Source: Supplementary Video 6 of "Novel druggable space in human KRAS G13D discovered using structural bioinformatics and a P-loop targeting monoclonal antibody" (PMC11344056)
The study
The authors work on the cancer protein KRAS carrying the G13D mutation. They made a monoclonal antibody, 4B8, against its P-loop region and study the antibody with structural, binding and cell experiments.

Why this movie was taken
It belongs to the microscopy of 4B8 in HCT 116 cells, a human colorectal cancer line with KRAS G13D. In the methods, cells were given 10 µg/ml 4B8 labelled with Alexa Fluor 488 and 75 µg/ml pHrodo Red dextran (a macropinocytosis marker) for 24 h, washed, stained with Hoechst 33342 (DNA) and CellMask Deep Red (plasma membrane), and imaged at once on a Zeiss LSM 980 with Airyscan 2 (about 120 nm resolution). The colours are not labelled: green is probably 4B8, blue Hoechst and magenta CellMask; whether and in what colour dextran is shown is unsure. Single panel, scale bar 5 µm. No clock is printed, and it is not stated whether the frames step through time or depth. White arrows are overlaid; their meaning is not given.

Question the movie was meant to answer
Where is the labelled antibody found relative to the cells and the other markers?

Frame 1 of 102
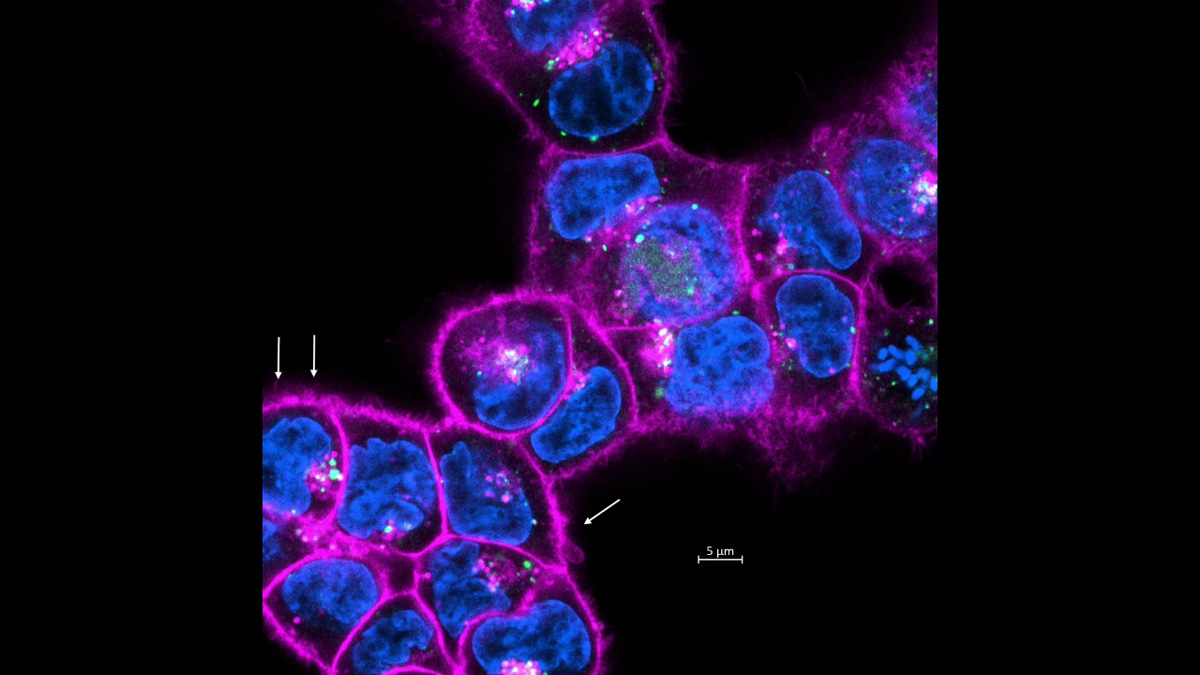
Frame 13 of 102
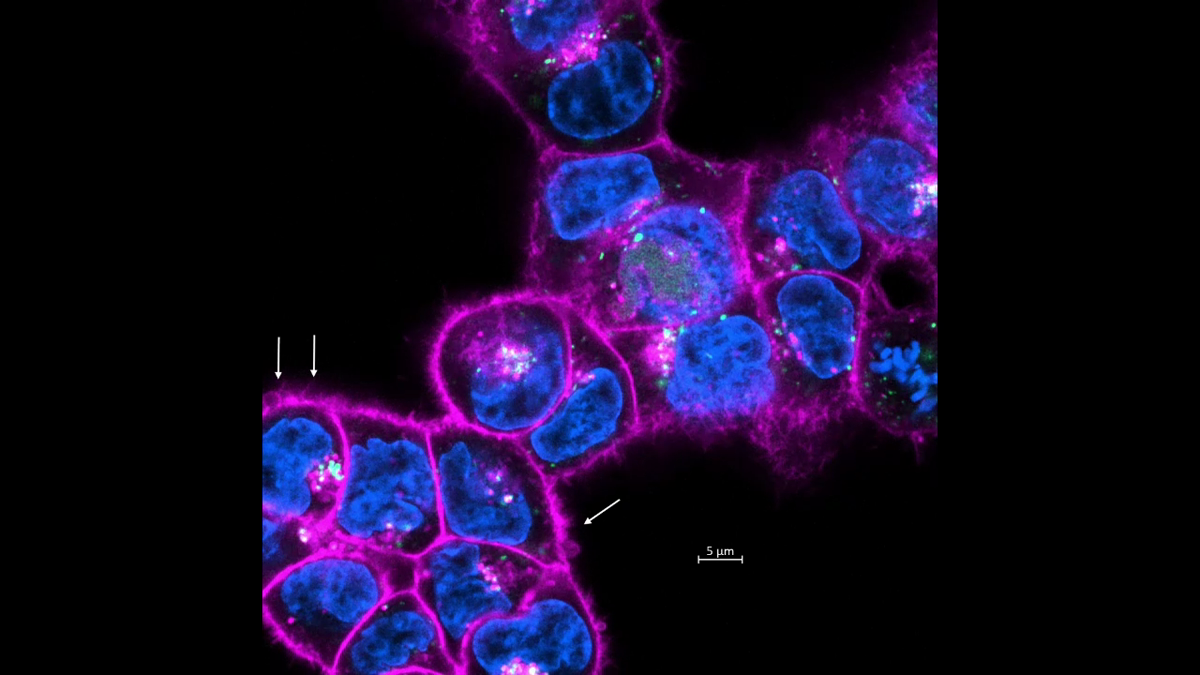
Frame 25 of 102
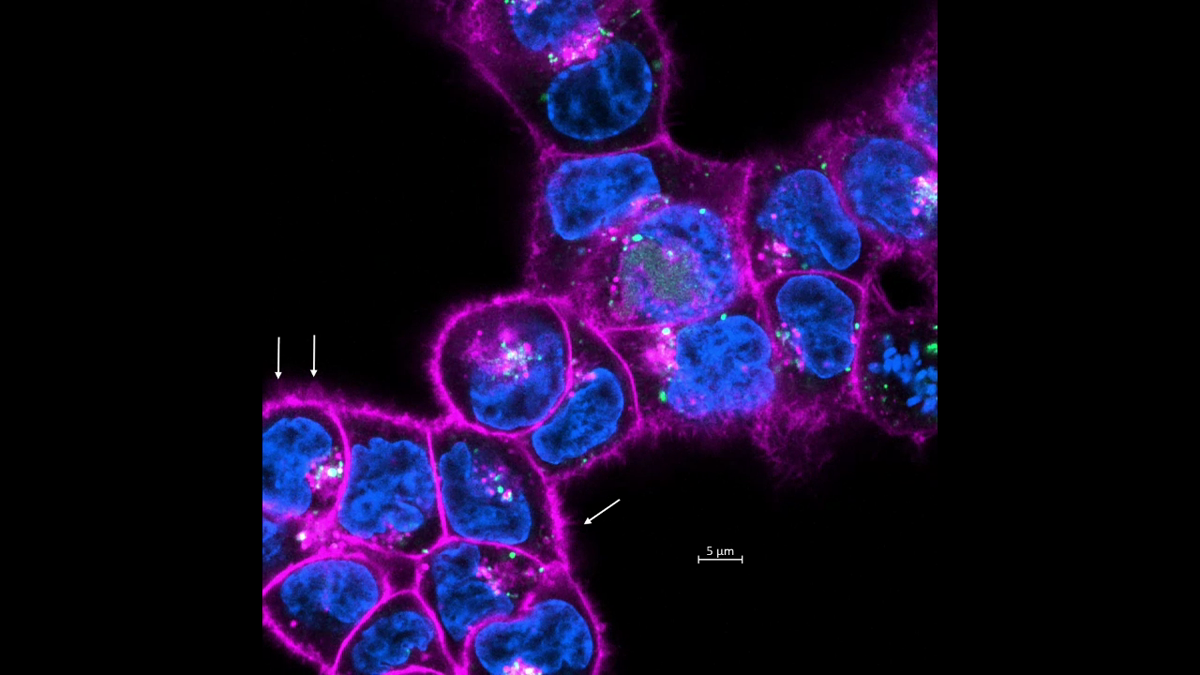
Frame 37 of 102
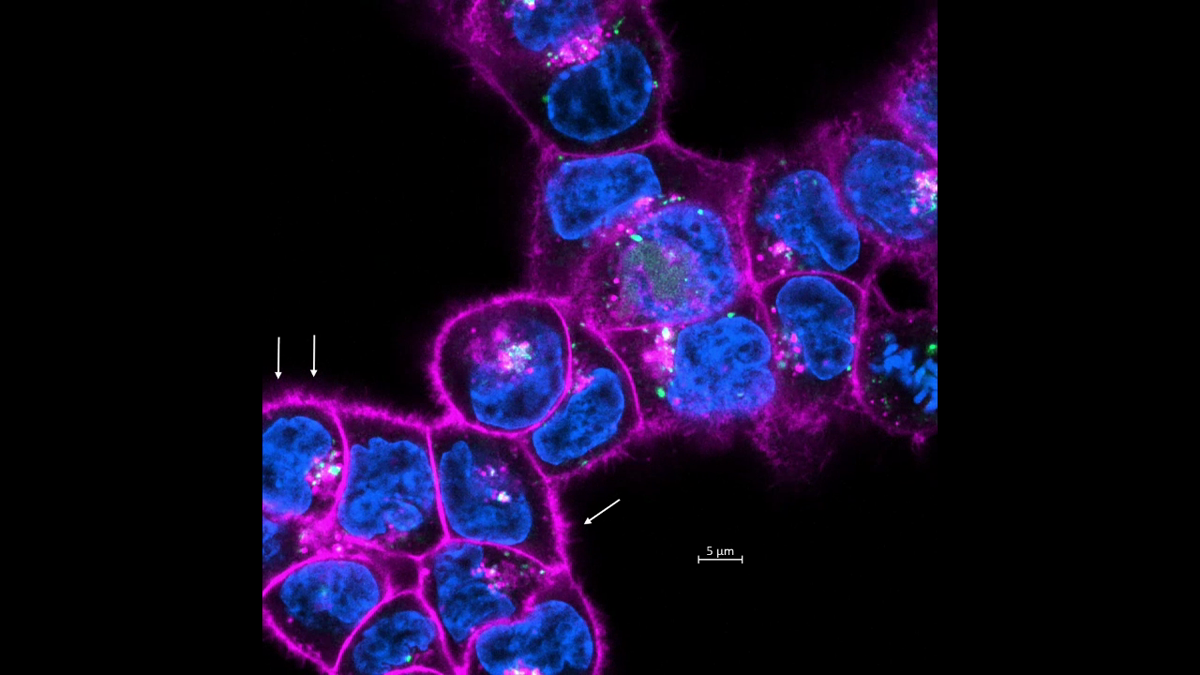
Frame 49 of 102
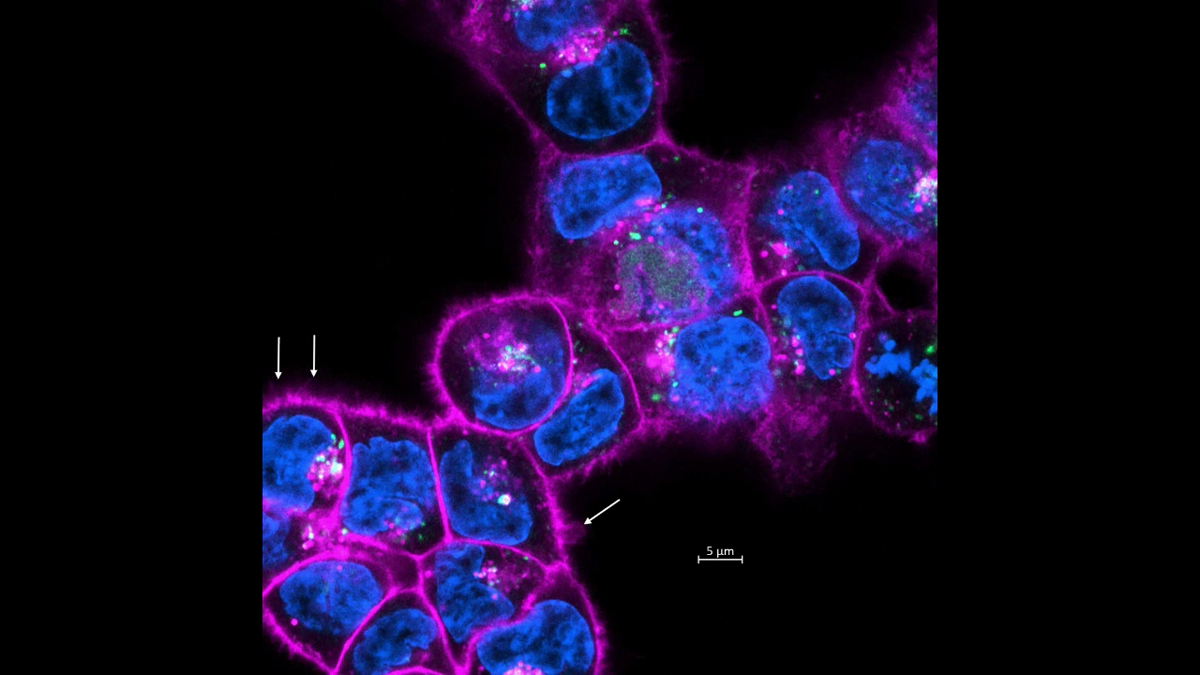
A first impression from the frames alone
Mitotic cell holds 4B8 puncta but few membrane-dye-rich vesicles. Seen: the mitotic cell's dark cytoplasm contains several 4B8 puncta and only sparse, small CellMask spots, while the adjacent interphase cell packs large dye-rich vesicles beside its nucleus. From the methods: antibody was present for 24 h and CellMask was added afterwards, so the two labels act as an accidental old-versus-new uptake test. Established knowledge: several endocytic routes are reported to slow in mitosis, though the extent is debated. Inference: this cell may have taken up antibody before mitosis and internalised little membrane since. This differs from the scattering of puncta already noted, because it concerns cargo content.

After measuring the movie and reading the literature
Dividing cell's antibody spots carry little membrane dye
In the one dividing cancer cell in view, antibody spots are as common as in its neighbours but the membrane-dye vesicles are small and take up little area, although this cell's surface is also dimly stained, so a pause in uptake is only one possible reason.

The tests that would decide this could not be run: there is one mitotic cell, cut by the image edge, in one plane, with no timed tracer. A test I could run, scaling dye to each cell's edge staining, came out partly against the claim.

Cells were fed antibody 4B8 for 24 h and stained with CellMask just before imaging, so antibody may be a day old while internal dye should be recent. One cell at the right edge has separate condensed chromosomes and no nuclear outline. It was compared with 11 interphase cells over 17 distinct images.

Seen: its dye/antibody spot ratio is the lowest of 12 cells at three thresholds, 0.22-0.39 against interphase medians of 1.08-3.74. Bright dye spots fill 0.8% of its section against 1.6-15% in ten interphase cells, and they are the smallest. Antibody spots are ordinary, 2.6% against 0.9-6.2%.

Narrowing this: dye spots are not few in number, since three of ten interphase cells have fewer, nor faintest by median. At a low threshold, cell F has less dye area and D is close. One image of F overlaps the mitotic ratio at that threshold.

The cell's free edge is half as bright as in lower-left cells. After scaling, its ratio (1.45) overlaps one of six measured interphase cells (E), its dye area is no lower than in two (D, F), and 92% of its antibody puncta carry dye. Yet D, equally dim, keeps a ratio of 4.66. So weak loading is a serious rival (0.25), not a full account. Missing the vesicle cluster in section is another (0.2): seven of 11 interphase cells gave no window matching its dye and antibody, but only 24% of its own windows passed.

Untested: cause and timing. Reduced uptake in mitosis after earlier antibody loading is my leading reading at about 0.4. Dye vesicles grew during the movie in six of 11 interphase cells and shrank in this one, but they also shrank in two interphase cells, and focus change is not excluded.

It repeats nowhere: Video 7 shows no mitotic cell in the frames viewed. The paper and supplement text do not mention dividing cells in what I read; Figs S3 and S4 could not be opened as images. Mitotic inhibition of clathrin uptake is known (PMC3924242), with dissent in print. What is left is one suggestive example. Full z-stacks of many mitotic cells with a short second-tracer pulse would settle it.

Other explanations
1. Weaker dye loading of this cell (0.25). For: free edges at 91-93 levels against about 200 at lower left; normalising brings it into overlap with E, and to D and F in dye area. Against: D is equally dim yet has a normalised ratio of 4.66; A has 3.48; the mitotic median is still lowest of the 7 cells measured. Normalising also lowers the effective threshold to about 18 levels, nearer noise, and a dim edge may itself reflect mitotic rounding (inference).

2. Section sampling or dispersal of the cluster, dilution in a rounded cell (0.2). For: D and F are dye-poor in section; 42% and 77% of their 60%-area windows are as dye-poor as the mitotic mean. The cell is cut by the image edge. Against: windows both dye-poor and holding at least 70% of its 4B8 were 10% (F), 6% (D), 2% (K), 1% (J) and 0 in seven of 11 interphase cells; only 24% of the mitotic cell's own windows pass, so this test is not sensitive.

3. Normal uptake, with altered recycling or fragmentation of an endolysosomal or Golgi pool (0.1). For: endolysosomes are reported active in mitosis. Against: mitotic lysosomes are reported larger in U2OS (PMC8909281), while the dye spots here are smaller. Not excluded.

4. Leakage, saturation or display artefact (0.05). Hoechst leaks into green at 0.35, but masking chromosomes leaves about 5 4B8 puncta per image.

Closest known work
Nearest: PMC3924242 (opened): clathrin-mediated endocytosis is shut down in early mitosis in HeLa; transferrin uptake is prevented; membrane tension and actin explain it. Same: less recent uptake in early mitosis. Differs: receptor cargo, timed uptake, many cells. It cites Berlin and Oliver 1980 on pinocytosis in mitosis (title seen only).
PMC6315415 (opened, passages): most data support clathrin inhibition in mitosis; EGFR still enters by a non-clathrin route.
PMC8909281 (opened, passages): mitotic lysosomes larger and less acidic; endolysosomes active; cites Tacheva-Grigorova 2013, 'Clathrin-Mediated Endocytosis Persists during Unperturbed Mitosis' (title only).
What is left as new: one KRAS-mutant cell with antibody load and later membrane dye, not a new principle.

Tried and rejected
Edge normalisation came out partly against the reading, so 'confirmed' became 'partly confirmed' and the probability fell from 0.55 to 0.4. Withdrawn: that no single image overlaps (F overlaps at threshold 20), that dye vesicles are few (number is ordinary), that they are the faintest (C is fainter by median), that six of 11 cells gave no matching window (it is seven), and that 42% against 66-100% of dye-bearing puncta is strong evidence (it disappears on normalisation).
Rejected: a separate red dextran signal (dextran mapped to magenta is not excluded), chromosome leakage as the puncta (masked), lateral drift. The interphase rise in dye is not used as proof of uptake: D and E fall, and nuclear outlines shift slightly. A check returned no output and was rewritten as a check.

